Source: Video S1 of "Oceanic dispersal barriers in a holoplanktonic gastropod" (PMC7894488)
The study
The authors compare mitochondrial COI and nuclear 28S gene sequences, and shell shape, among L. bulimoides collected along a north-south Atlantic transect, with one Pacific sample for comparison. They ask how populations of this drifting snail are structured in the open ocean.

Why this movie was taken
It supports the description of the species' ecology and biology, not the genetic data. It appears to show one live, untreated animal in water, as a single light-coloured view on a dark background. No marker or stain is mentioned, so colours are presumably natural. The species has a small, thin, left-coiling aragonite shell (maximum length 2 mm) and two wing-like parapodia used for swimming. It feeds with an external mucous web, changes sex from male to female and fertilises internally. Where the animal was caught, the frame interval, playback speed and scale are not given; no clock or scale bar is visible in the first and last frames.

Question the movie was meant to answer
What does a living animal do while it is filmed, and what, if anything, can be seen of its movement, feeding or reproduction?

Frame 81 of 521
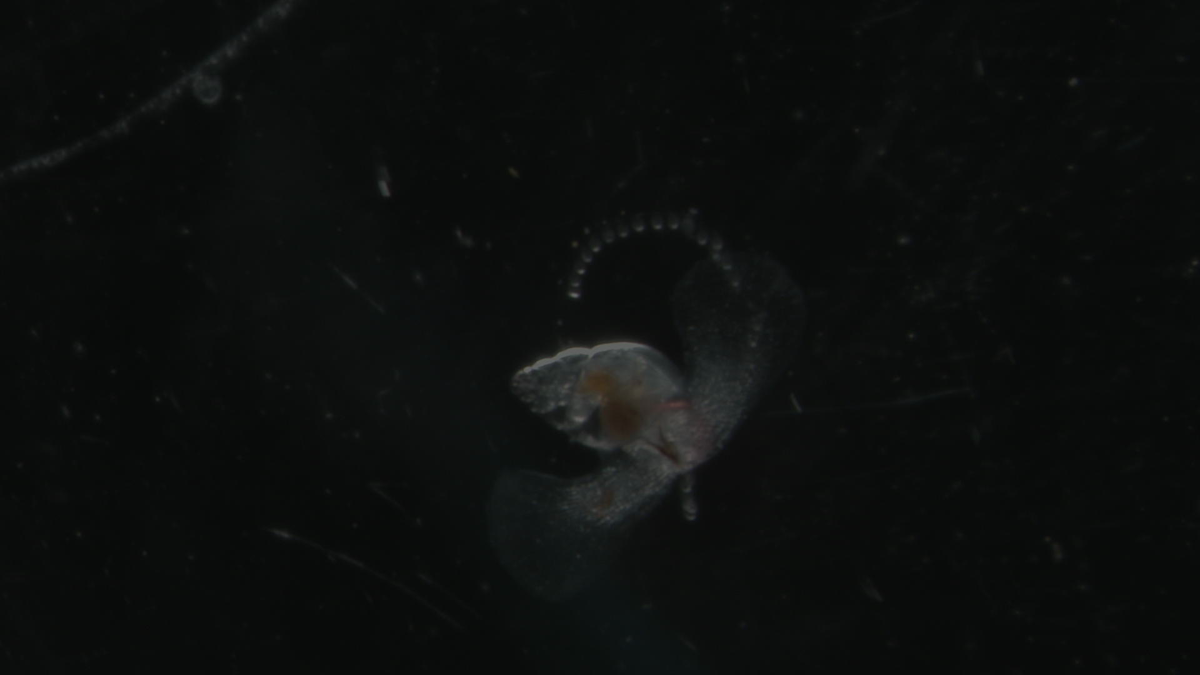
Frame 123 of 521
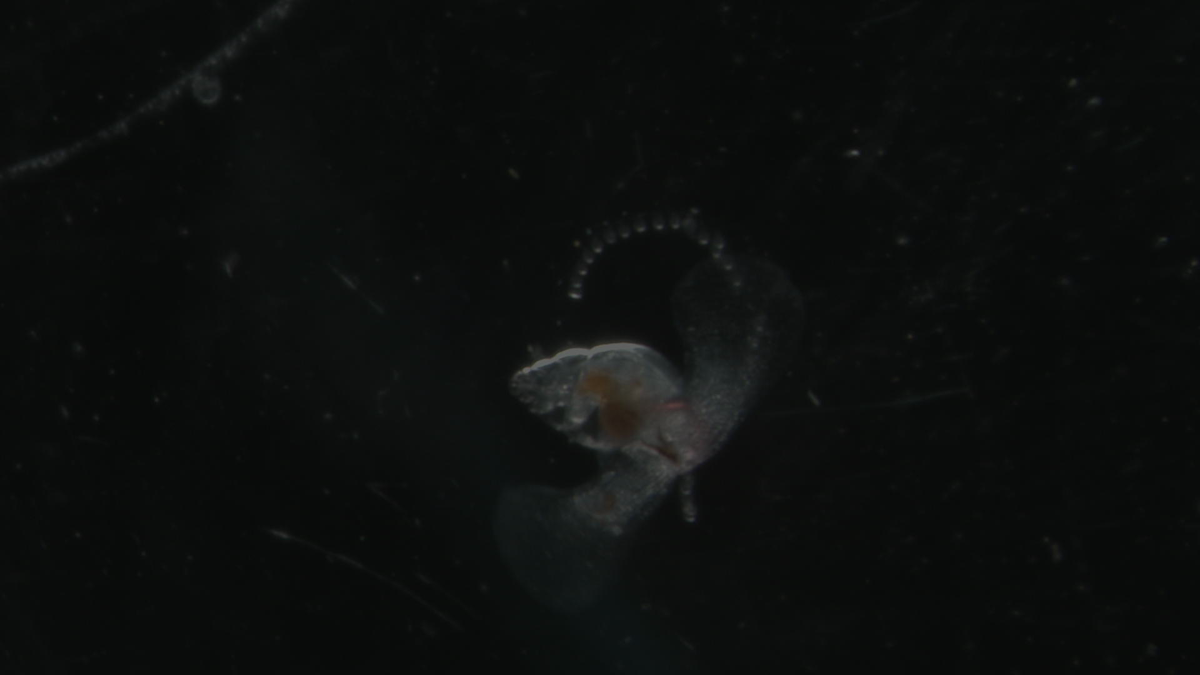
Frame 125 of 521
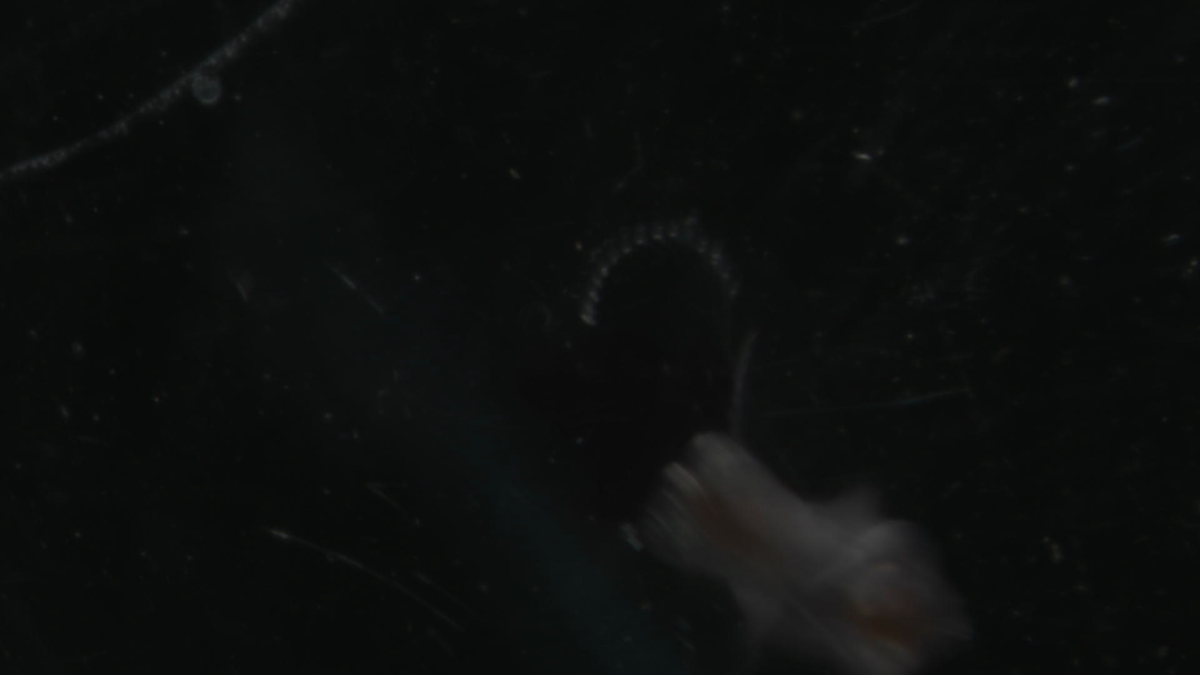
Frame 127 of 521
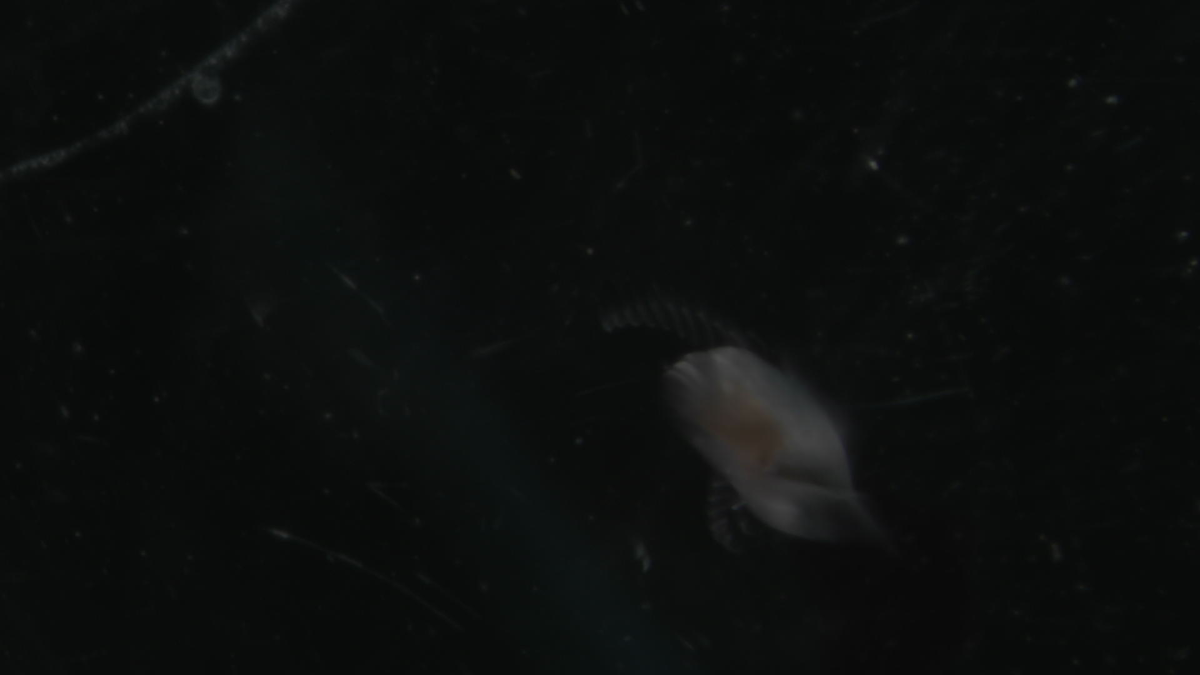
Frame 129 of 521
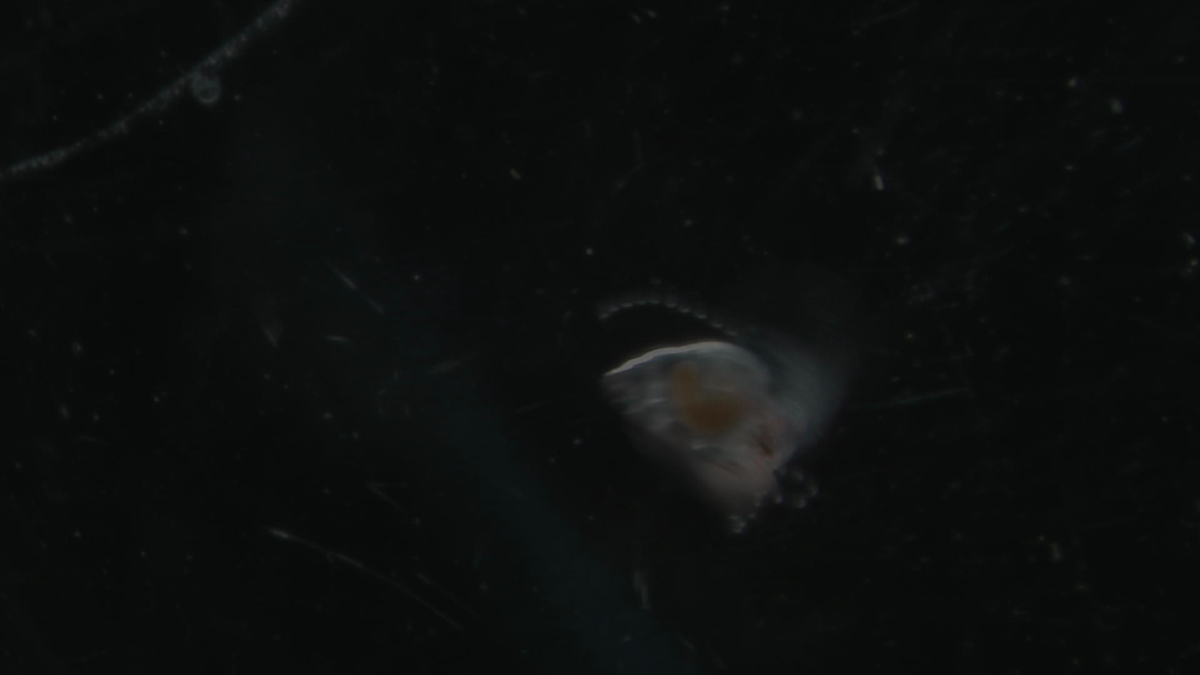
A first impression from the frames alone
One bead string may wrap the snail and be redistributed by the burst. Before the burst (frames 75-123) the long row ends on the adjacent wing. A line of specks continues along that wing toward the head, and a short chain of a few beads hangs from the other side of the head. After frame 129 the free row shows fewer beads, some beads are visible through the wing, and the head region carries a cluster with many more beads in branching lines. The simplest inference is one long string draped over wing and head that slid and refolded during the dash. New release during the blurred frames would give the same picture. An egg string carried while the female keeps swimming would be useful reproductive information for this species. Eggs remain an inference, because no laying is visible.

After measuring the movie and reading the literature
Sea butterfly's egg string shifts during a dash
In one sea butterfly filmed while laying eggs, a single sudden dash left fewer visible eggs in the row behind her shell and more at her head, with a similar visible total, which suggests mainly shifted string but does not rule out newly laid eggs.

The source paper already gives the main biology: this species lays free-floating egg strings, and the supplement says that this video shows an individual laying them. The first reader's caution about eggs is therefore answered by the authors. The open question is small: in one dash of one animal, did string already outside the body move, or were new eggs laid?

The picture described is real. Before the dash, 16 eggs arc behind the shell to the wing, at least two bead-like spots continue along that wing, and a short overlapping chain with three or four highlights hangs at the head. Afterwards the row shows about 9-11 eggs and the head 12-15, in bent chains. I read the branching as chains crossing in projection.

The dash shows that the string stays with the swimmer. While the body jumps away, the row's free end moves only about 30 pixels; in the next frame the row trails and converges on the body. It is attached or caught; which one is untested.

The count test is not decisive. By hand the visible totals are 21-25 before and about 23-26 after. The same detector on both sides, with loose specks removed, gives 18-20 before and 19-23 after. The row loses five or six eggs and the head gains seven to ten. Totals overlap, but a rise of up to five is allowed and speaks against strict conservation. The detector recovers 12 of 12 pasted beads down to 7-pixel spacing but only 3 of 12 at 3 pixels, so a chain seen end-on is undercounted. Against a large hidden bunch, frame 1, from another angle, also shows only about three head beads. If no eggs were new, most must have slid over from the row and wing side.

Timing favours shifting. About 13 eggs are at the head by frame 131, and head counts stay at 10-12 over frames 200-520; the row is steady over frames 56-122. No laying is seen in quiet phases, but the authors say the animal was laying, and blurred frames could hide some. I give mainly shifting 60%, some new eggs 30%.

One continuous string is only about even odds, since no frame resolves the link over the head. Not available: a scale, a clock, another movie, the embedded Figure S1, and the 1978 account. The nearest other opened paper, on L. helicina antarctica, describes ribbon-shaped egg masses. What is left as new is a small behavioural detail from one event.

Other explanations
1. Some eggs newly released during the dash, alone or with shifting (about 30%). For: authors describe laying; head 2-4 to 10-15; possible net rise up to 5. Against: row falls by 5-6 at the same time; no growth in quiet frames 56-122 or 200-520.
2. Mostly a changed viewing angle or uncovering of hidden beads (about 10% as main cause; surely contributes). For: the chain before the dash overlaps, and the detector loses beads below 7 px spacing. Against: frame 1 shows few head beads from another angle; bent arms at frame 131.
3. Two or more separate strings (about 50%; a question of topology, compatible with shifting). For: no link over the head is seen. Against: bead-like spots lead along the wing toward the neck in frames 12 and 112-122, absent in the control strip for frames 60-122.
4. Bubbles, food or another organism (under 3%): the authors call them egg strings in this very video.
5. Splice or duplicate-frame artefact (under 2%): no duplicates, dish scratches stay within 12 px.

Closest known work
PMC7894488 (source, opened): same animal and video, egg strings being laid. Left as new: only the bead counts and the lagging, trailing and regrouping of the string in one dash. PMC4867431 (opened): L. helicina antarctica releases eggs in gelatinous bean-ribbon masses; same genus, different egg-mass form, no towing in the passages read. PMC6942316 and PMC5467808 (opened, searched for egg terms): no match. Lalli & Wells 1978, the species' original account, was not available, so it may already describe this.

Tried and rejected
The detector as sole counter: misses the tilted and blurred beads (10-12 in the row at frames 16-44; 7 + 7 at frames 145-153) and includes specks. Specks beside the row as landmarks: not shown to belong to the string. Automatic counting over the wing base: texture resembles beads. Eggs per second or micrometres: no clock or scale. Row tracking after frame 400: match fell to 0.12-0.3 at the end. Gut centroid at frames 124-126 is approximate because images are blended. 'Unfolding of a hidden bunch' as the main source of the head eggs: dropped, because frame 1 also shows few there.

